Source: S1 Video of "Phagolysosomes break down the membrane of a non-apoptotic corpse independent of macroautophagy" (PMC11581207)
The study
The authors use live early Caenorhabditis elegans embryos to ask how Atg8/LC3 family proteins and autophagy genes relate to the clearance of a dying polar body taken up by embryonic cells. They also follow where a tagged LC3 homolog, LGG-2, is found in the embryonic cells themselves.

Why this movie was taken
It follows the LGG-2 reporter in a living embryo, a control according to the text, from the 2-cell stage toward the 4-cell stage. mCh::LGG-2 (magenta) reports the LC3 homolog; the authors count bright cytoplasmic puncta of this reporter as autophagosomes. GFP::H2B (yellow) labels histones, so it shows chromosomes and mitotic stage. Top panel: mCh::LGG-2 alone. Bottom panel: the same embryo with both channels merged. Each image is a maximum projection of six planes 1.5 µm apart, recorded every 45 s; the printed clock runs from 0:00 to 6:45 (min:s). Playback is 5 frames per second. Scale bar 5 µm.

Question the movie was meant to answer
Does the distribution of mCh::LGG-2 in the cells change as they divide, and if so where and at which mitotic stage?

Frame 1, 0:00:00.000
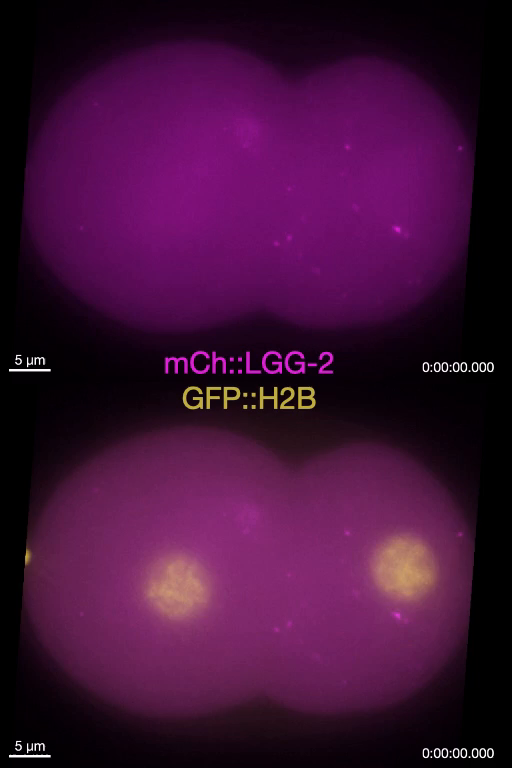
This is a two-cell *C. elegans* embryo: the larger cell is AB, at the anterior, and the smaller is P1, the germline precursor, identified here by their sizes. The small H2B spot at the outer edge of AB is probably a polar body, the discarded product of meiosis.

LGG-2 is one of the worm's two Atg8/LC3 proteins. In autophagy, a soluble cytosolic pool is attached to lipid and joins membranes, so a diffuse signal mostly reports the free protein and bright puncta the autophagosomes. In early embryos, autophagy is known to clear sperm-derived mitochondria and membranes. The experiment asks whether LGG-2 moves elsewhere as cells divide, with H2B giving the mitotic stage.

Both nuclei are still single, round and about 7 µm across, and their mottled H2B suggests chromosomes beginning to condense, probably in prophase. No metaphase plate has formed. LGG-2 is mostly diffuse through both cells, with no obvious enrichment around either nucleus. A few puncta stand out, mainly in P1 and near the AB–P1 boundary, with the brightest beside the P1 nucleus; some may be autophagosomes around paternal remnants, but no marker here tests that. AB also contains a faint, broader patch of LGG-2 without H2B, whose identity is unclear. This is the pre-division baseline.

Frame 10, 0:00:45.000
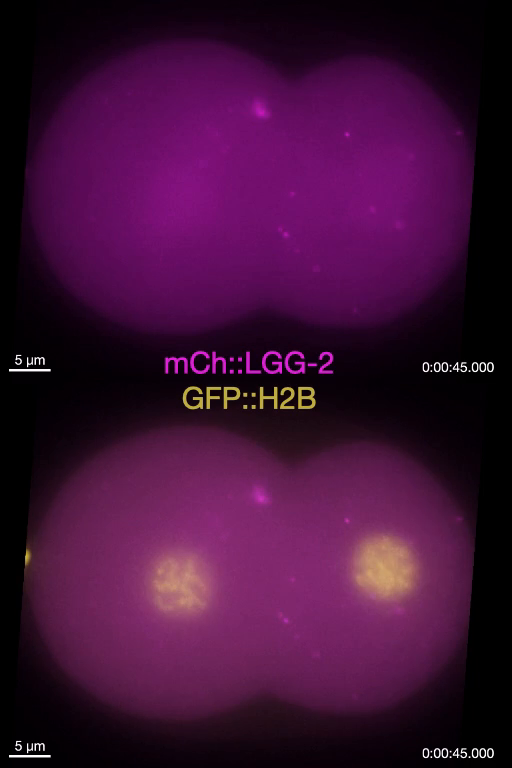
AB is now clearly in prophase and ahead of P1: its H2B has resolved into thick, separate threads with dark gaps, while P1 chromatin is coarser than before but still fills its nucleus. This fits the known asynchrony at this stage, in which AB enters mitosis about two minutes before P1, partly because AB receives more of the mitotic activators and P1 is slowed more by checkpoint signalling.

The P1 nucleus has moved about 2 µm toward the cell centre. Microtubules and dynein probably pull it there with its centrosomes as the P1 spindle axis is set up; neither is labelled here.

LGG-2 remains mainly diffuse, with at most a slight brightening around the AB nucleus. The broad patch in AB is gone, and a compact, brighter LGG-2 body lies about 3 µm away, near the AB–P1 furrow. It may be the same structure, moved or refocused. The bright punctum beside the P1 nucleus has faded, which could mean it left the imaged planes rather than was degraded.

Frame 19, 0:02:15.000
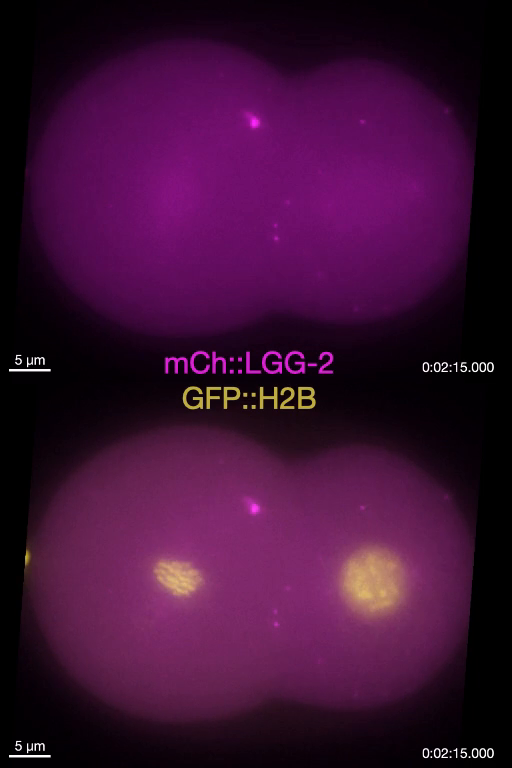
AB enters prometaphase by 1:30 and, by 2:15, has gathered its chromosomes into a compact group about 6 µm across. Their parallel rods suggest a metaphase plate seen obliquely; they have not yet separated. About a third of AB's nuclear H2B signal is lost between 0:45 and 1:30, as expected if free histone escapes when the nuclear envelope opens. P1 is still in prophase, its round nucleus moved roughly another 2 µm toward the cell's middle.

AB's diffuse LGG-2 redistributes with this step: at 1:30 a nucleus-sized disc, about 24% brighter than its surroundings, encloses the chromosomes, and by 2:15 it is fainter. Soluble LGG-2 probably enters the opened nuclear region, but entry alone should only level it with the cytoplasm. In one-cell embryos free GFP leaves at this step and MEX-5 enters without accumulating, whereas tubulin and even dextran concentrate there (PMC9273622). Some retention is therefore likely, by binding, by the nascent spindle region or by organelle exclusion.

In P1 two faint LGG-2 foci now flank the intact nucleus, 5–6 µm from its centre, the posterior one clearer. They probably mark the centrosomes, so pole enrichment may begin before the nucleus opens. The LGG-2 body near the furrow persists and looks more compact; puncta stay few.

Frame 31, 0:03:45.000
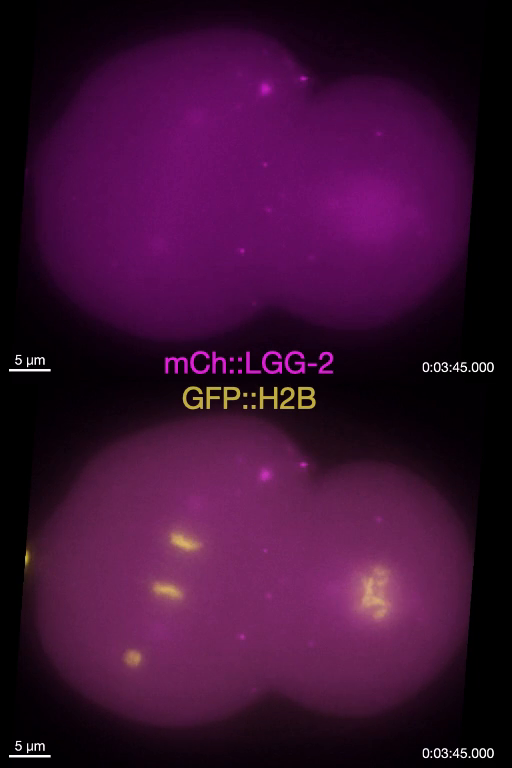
AB enters anaphase between 3:00 and 3:45: its compact metaphase group becomes two parallel H2B bars about 7 µm apart. They separate mostly across the embryo's long axis, and AB bulges over P1, probably as spindle elongation pushes the cell within the eggshell. P1, still in prophase at 3:00, is in prometaphase by 3:45, about 2¼ minutes after AB reached that stage.

P1 now repeats AB's LGG-2 change. A nucleus-sized zone around its irregularly clustered chromosomes rises from about 16% to 28% above the nearby cytoplasm as the nucleus opens, strengthening the case that soluble LGG-2 enters and is retained there. The two faint foci beside P1 remain, now at the edges of this zone.

AB shows polar LGG-2 too. One focus is already visible on the future upper side of its spindle at 3:00, in metaphase, and by 3:45 a pair lies about 5 µm poleward of the chromosome sets, where the centrosomes should be. Microtubule- or centrosome-associated LGG-2 could explain them, as could membrane: in one-cell embryos an ER-derived reticulum, the centriculum, surrounds each centrosome (PMC13380966).

A round H2B body about 2 µm wide appears faintly beside the AB spindle before anaphase, then sharpens, so it is not a lagging chromosome. It is probably the second polar body entering the imaged planes, with no LGG-2 ring or punctum on it. LGG-2 puncta remain few.

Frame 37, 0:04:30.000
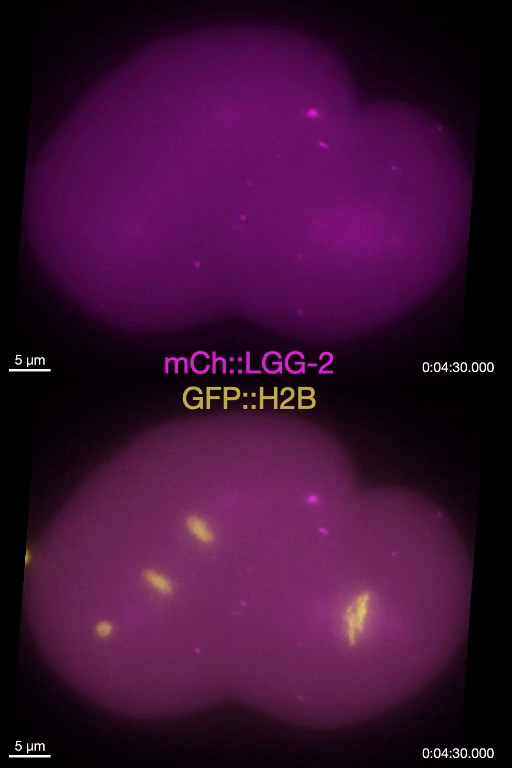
P1 nears metaphase: its irregular chromosome cluster has tightened into a rough plate about 6 µm long, set across the embryo's long axis, though loose strands show that congression is not finished. AB is in late anaphase, its chromosome sets now about 8 µm apart and no wider than before, so they have not visibly begun to decondense. No clear furrow divides AB yet.

In P1, LGG-2 still fills the region around the plate and brightens again at two foci 5–6 µm to either side, where the spindle poles should lie. AB's foci stay about 5 µm poleward of each chromosome set and move apart, from roughly 16 to 18 µm, as its axis tilts. LGG-2 thus follows the poles of an elongating spindle, which argues against simple spreading after nuclear opening and favours spindle or centrosome association, or a pole region enriched in cytosol or membranes.

The AB spindle turns by about 20°, and the LGG-2 body, the cell boundary, P1's plate and the inner H2B body shift in the same rotational sense, while the outer polar body stays put. The cells are thus probably turning within the eggshell. AB's elongation against the shell is one possible cause; chiral actomyosin flows, reported to drive AB's skew during cytokinesis (PMC7394549), are another, although most of this tilt comes before a clear furrow. LGG-2 puncta remain few, showing no autophagosome burst.

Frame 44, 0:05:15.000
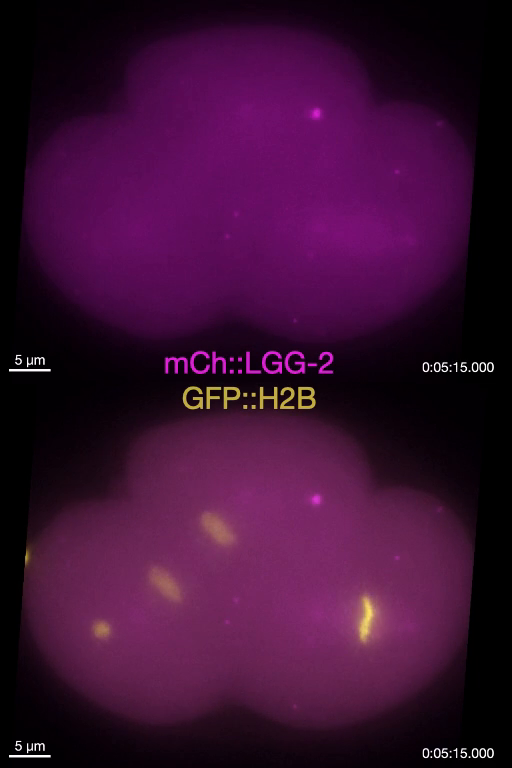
AB begins cytokinesis as its chromosomes enter telophase. A notch roughly 2–3 µm deep has formed on its free outer edge, on the plane midway between the chromosome sets, and the future daughters bulge on either side of it. The anaphase spindle probably positions this contractile furrow through RhoA-driven actomyosin, as known in one-cell embryos. No furrow yet shows on the side facing P1. The sets have separated only about 1 µm more, so elongation is slowing, and their H2B is broader and dimmer, which supports decondensation, though defocus could add to it.

P1 is now clearly in metaphase: its chromosomes have tightened into a thin, straight plate with no separated sisters.

LGG-2 still forms a band along P1's spindle, and a distinct focus caps each end, about 11 µm apart. The plate itself is no brighter in LGG-2 than the spindle beside it, so the reporter is not simply following chromatin. AB's polar foci have become fainter and more diffuse, so the enrichment appears temporary and fades as AB leaves mitosis while P1's is maintained. The bright LGG-2 body persists; its smaller neighbour is no longer visible, perhaps having left the imaged planes, and puncta remain few.

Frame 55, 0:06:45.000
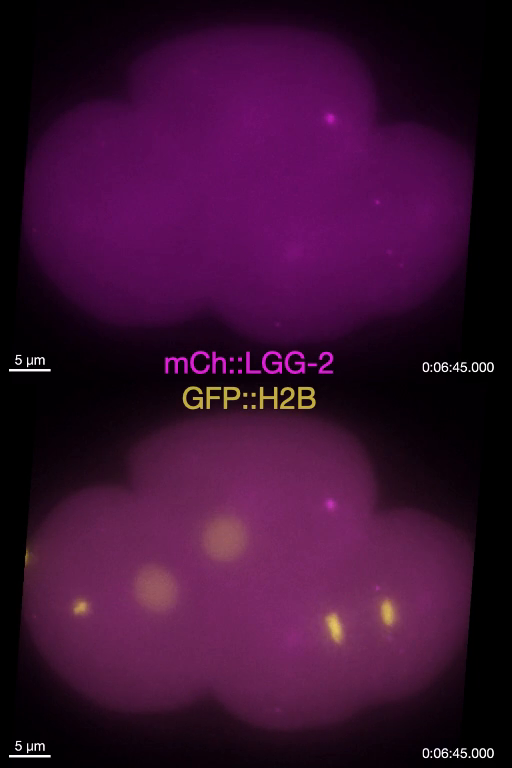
AB's two daughter nuclei (ABa and ABp) re-form while P1 enters anaphase. AB's H2B bars swell by 6:00 and become smooth, round nuclei about 5 µm across by 6:45, which supports decondensation as the main reason they dimmed at 5:15. AB's outer notch is no deeper in outline than at 5:15, and without a membrane marker its completion cannot be judged.

P1's sister chromatids separate along the embryo's long axis, about 4 µm apart at 6:00 and 7 µm at 6:45; its anaphase, like its nuclear opening, comes about 2¼ minutes after AB's. A shallow dent appears on one side of P1, but it is off the mid-spindle plane and may not be a furrow.

LGG-2 keeps to both P1 poles as the spindle elongates: at 6:00 two equally bright foci sit about 14 µm apart, with a fading band between them. By 6:45 they are about 17 µm apart, each some 5 µm beyond its chromosome set; the anterior one is sharper, the posterior broader and slightly weaker. P1 thus repeats AB's pattern, supporting a spindle-pole enrichment of unknown binding partner. AB's nuclei show no clear LGG-2 enrichment, so the change appears reversible.

The inner H2B body changes from a round spot to a rod about 1.7 by 1.3 µm with little change in total H2B, so its chromatin probably compacts. A very faint, diffuse LGG-2 excess overlies it, without a ring. The bright body persists and puncta remain few.

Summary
This two-cell *C. elegans* embryo divides toward the four-cell stage, with AB ahead of P1 by about 2¼ minutes at both nuclear opening and anaphase. H2B shows AB in prophase at 0:45, prometaphase at 1:30, an apparent oblique plate by 2:15, and anaphase by 3:45. By 5:15 it is in telophase with an outer furrow, and by 6:45 two nuclei have re-formed. P1 reaches prometaphase at 3:45 and holds a thin plate at 5:15. By 6:00 it is in anaphase along the embryo's long axis, while AB separated mostly across it. AB's spindle tilts after 3:45 as the cells turn, through eggshell confinement of the elongating cell, chiral cortical flows (PMC7394549), or both.

LGG-2 stays largely diffuse, but some gathers in a nucleus-sized zone as each cell enters prometaphase, and in small foci at the spindle poles that move apart as the spindle elongates. Soluble LGG-2 probably enters the opened nuclear region and is retained, since free GFP leaves that region at this step in one-cell embryos (PMC9273622). Centrosome or microtubule association, or the membrane around centrosomes (PMC13380966), could explain the foci. AB loses the chromosomal zone during anaphase; its polar foci fade by nuclear re-formation. Bright puncta remain few.

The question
The movie answers largely yes. Diffuse LGG-2 changes distribution during mitosis. In AB it is about 24% above nearby cytoplasm around the chromosomes at 1:30, weaker at 2:15, and in two polar foci at 3:45–4:30. P1 shows faint foci beside its nucleus at 2:15–3:00, while still in prophase, then a chromosomal zone about 28% above nearby cytoplasm at 3:45, a band with a focus at each end in metaphase (5:15), and foci at both separating poles in anaphase (6:00–6:45). AB's re-formed nuclei show no enrichment; P1's return to baseline is not recorded. Bright puncta number roughly four to nine per time point, with no mitotic burst. One embryo, weak contrast, projected planes and no tubulin, centrosome or membrane marker leave the structure involved unidentified.

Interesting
1. P1's polar LGG-2 foci appear before its nucleus opens, whereas the chromosomal zone brightens only when it opens. Two processes may be at work: recruitment to centrosomes or their surrounding membrane, and retention of soluble LGG-2 in the nascent spindle region. Confidence is moderate. Tubulin, centrosome and ER markers would test where the foci lie; brief microtubule depolymerisation and a lipidation-defective LGG-2 would test what holds each pool.

2. One bright LGG-2 body about 1 µm wide lasts from 0:45 to 6:45 and ends in the AB daughter nearer P1, probably ABp. It could be a long-lived autophagosome cluster, an aggregate or a membrane remnant inherited by one daughter. An internalised P0 midbody is less likely, because internalisation was timed to about 7 minutes after the four-cell stage and LGG-2 enriches on midbodies after it (PMC5087666). Its persistence is fairly certain, its identity is not. Lipidation-defective LGG-2, with lysosome and paternal-mitochondria markers, could separate these.

3. The inner H2B body, probably the second polar body, goes from round (3:45) to compact and rod-like (6:45) while its total H2B hardly changes, so its chromatin is probably condensing, in a cell-cycle response or during death. A faint, diffuse LGG-2 excess over it grows from about 4% to 7–9%, without a ring. This could be the polar body's own cytoplasm, overlying cytoplasm or the start of LC3 recruitment. Confidence is low. Longer three-dimensional imaging with membrane and cell-death markers, and with LGG-2 expressed only in the embryo, would test this.

